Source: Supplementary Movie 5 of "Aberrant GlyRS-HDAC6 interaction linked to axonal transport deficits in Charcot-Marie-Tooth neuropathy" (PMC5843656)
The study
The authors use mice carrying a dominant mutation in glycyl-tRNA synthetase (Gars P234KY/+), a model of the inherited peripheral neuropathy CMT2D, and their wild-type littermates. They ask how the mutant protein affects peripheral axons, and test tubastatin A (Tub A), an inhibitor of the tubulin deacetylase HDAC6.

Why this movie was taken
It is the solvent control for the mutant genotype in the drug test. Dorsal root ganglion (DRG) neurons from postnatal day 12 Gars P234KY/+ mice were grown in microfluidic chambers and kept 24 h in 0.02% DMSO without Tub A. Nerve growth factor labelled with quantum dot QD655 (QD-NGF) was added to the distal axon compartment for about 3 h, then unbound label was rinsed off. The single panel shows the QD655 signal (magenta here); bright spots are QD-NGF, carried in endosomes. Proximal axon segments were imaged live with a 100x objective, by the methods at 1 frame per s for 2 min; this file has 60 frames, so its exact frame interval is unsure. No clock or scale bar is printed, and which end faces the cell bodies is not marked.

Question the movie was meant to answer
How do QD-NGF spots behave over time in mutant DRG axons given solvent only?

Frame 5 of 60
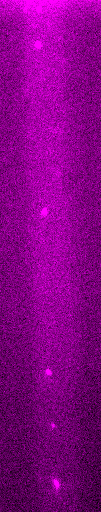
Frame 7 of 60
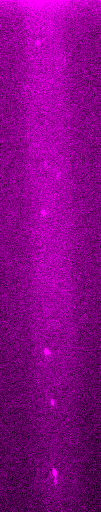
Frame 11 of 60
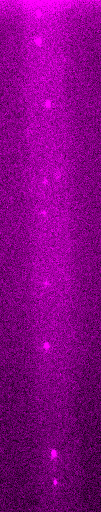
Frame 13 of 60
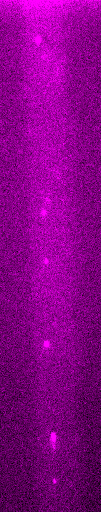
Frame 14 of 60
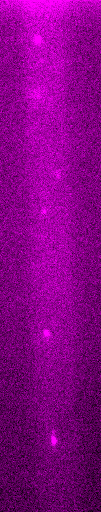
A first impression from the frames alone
Successive NGF carriers are seen at the same sites ahead of the midway carrier, and the slow lead finally stops at one of them. Seen: three runners that overlapped the midway carrier are next resolved at almost the same place ahead of it (frames 6, 17 and 29). A faint spot lingers close to there in frames 9-11, and the lead ends its long run at nearly the same place and holds it (frames 49-60). Two of the runners also share the next waypoint (frames 19 and 31), and both slow near that stretch or soon after it (frames 20-21 and 31-33). Inference: the axon may contain fixed slow zones, such as microtubule ends, a track switch, a stationary organelle or an altered tubulin patch, so pausing would not be set by each cargo alone as the notes suggested. Caveat: runners leaving one site at similar speed, sampled once per frame, will land at similar places by chance.

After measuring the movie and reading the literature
NGF runners share landing spots, not stopping places
Three of three fast NGF carriers appear at the same spots in one mutant nerve-fibre channel but pass the named spot at ordinary speed, so the match comes mostly from once-a-frame sampling, leaving only a weak, unrepeated hint of one stretch further on where all three slow down.

The claim needs runners to lose speed at the named place, and they do not: 3 of 3 cross 187 px at 22-23 px per frame, about their ordinary pace. The causal tests (microtubule ends, acetylated tubulin, organelles) cannot be run on these movies.

The positions themselves are real. Three of three runners sit at 185.1, 187.3 and 185.3 px in frames 6, 17 and 29, then at 143.4-143.7 px two frames later; the slow lead settles near 187. Frames are not duplicated. The faint lingering spot wanders and is gone by frame 12.

Nor do other rest sites hold runners. Where the lead waited about 16 frames (303 px), 2 of 2 runners pass near their fastest, 32 and 36 px per frame. Over four movies, 6 of 27 crossings of resident or stall sites fall in the runner's slowest quarter, about what chance gives. Long pauses look like a property of slow carriers, or of tracks that runners do not use. The pixels cannot tell, and one groove may hold several axons.

Why the spots match: similarly fast carriers sampled once per frame repeat each other's positions when their phases agree. One residue remains. The second runner repeats the first, 11 frames later, within 1.4 px RMS, about 0.24 um; 1,500 speed-permuted tracks never matched as well. All three runners are slow over 143-104 px, in a window near 122-130 px with p 0.027 or 0.068 depending on window width. Runner-only slowness correlates (0.41-0.55, p below 0.01).

Against that residue: it was found after the fact in three carriers; the individual stalls of two of them are 2.5-3.5 um apart; the lead is negatively correlated with the runners; all tracks in this movie together give p 0.21; and same-axon pairs across six movies share slow places no more than unrelated pairs (-0.02 against 0.02), in a test of moderate power. It repeats in 0 of 5 other movies.

The paper plots what looks like this recording in Fig. 4b and measures velocity and pause duration; in the passages read it does not ask where pauses fall. Supplementary Fig. 5 shows still images only. Recurrent, leaky pause sites are known in worm axons, with at least fifteen vesicles per site; three crossings here cannot test such a site.

Verdict: landing spots confirmed; stopping site at 185 px not supported; a shared slow stretch for fast runners in this one recording is a weak lead. Many runners per axon at faster frame rate would settle it.

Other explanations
1. A local stretch (about 104-143 px) that slows fast runners: about 18%. For: 3 of 3 runners below their median there; p 0.027-0.068. Against: exact stalls differ by 2.5-3.5 um, R1-R2 alone not significant (p 0.06-0.32), all-track correlation in this movie p 0.21, 0 of 5 other movies. 
2. Fixed stopping site at 185-187: about 3%. For: the lead stops there (1 of 1), a faint spot lingered nearby. Against: 3 of 3 runners unslowed; the spot wanders and vanishes. A leaky site catching a minority is not excluded by three crossings. 
3. Resident at 212 obstructs runners: about 3%. For: R2 waits at 225 in f26-27. Against: 3 of 3 cross 212 at 20-26 px/frame. 
4. Spliced or repeated frames: below 1%. 
5. Mislinking around R0 f8-11 or R1 f17-19: possible; the peaks at 185-187 do not depend on it. The R0-R1 match partly does. 
6. Carriers lie in neighbouring axons: cannot be excluded. Supplementary Fig. 5 shows microgrooves about 8-10 um wide that may hold more than one axon, and R1 runs about 2 px beside R0. That would remove the meaning of slow carriers being passed freely.

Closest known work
Nearest opened: PMC7873188 (passages read). C. elegans synaptic vesicle precursors traverse and pause at the same axonal position, taken as microtubule ends; about 24% of retrograde crossings pause. Same idea (recurring leaky pause sites); differs in cargo, species and in needing at least 10 traversing and 5 pausing vesicles per site. Left as new here: only the untested possibility of a shared fast-runner slow stretch in a CMT2D sensory axon.
PMC6823667 (passages read): review; stationary cargo and actin-rich regions as obstacles; cites Che, Chowdary and Cui 2016, 'Cargos slow down when crossing stationary organelles' (PMC4695265, not available; title only). Here 3 of 3 runners do not slow at the resident.
PMC9008462 (passages read): QD-BDNF in DRG axons; runs with pauses; speed depends on coarse location; attributes NGF-endosome pauses to local structures via Chowdary 2012.
PMC10243821 (passages read): CMT2D mice in vivo, slower endosomes, more pausing; no site analysis in the passages read.
PMC10645962 (abstract opening only): blocked roads and jams.

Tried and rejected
Duplicate or spliced frames: rejected. Dim permanent object at 185: no signal in the f30-44 mean, where the resident is seen at SNR about 9. Fixed off-lane faint spots (x 57,y 174; x 29,y 132; x 26,y 90; x 63,y 60) as the sites: 10-20 px beside the runner lane. Slow zones shared by lead and runners: negative correlation. Slowing at resident or stall sites: 6 of 27 crossings against about 7 expected. Synthetic control: one planted shared pause gives correlation 0.21 +/- 0.13 against 0.02 +/- 0.13 without, so the correlation test has only moderate power and absence elsewhere is not strong. Could not be run: microtubule-end, acetylated-tubulin or organelle maps; any site-by-site dwell map with enough carriers.

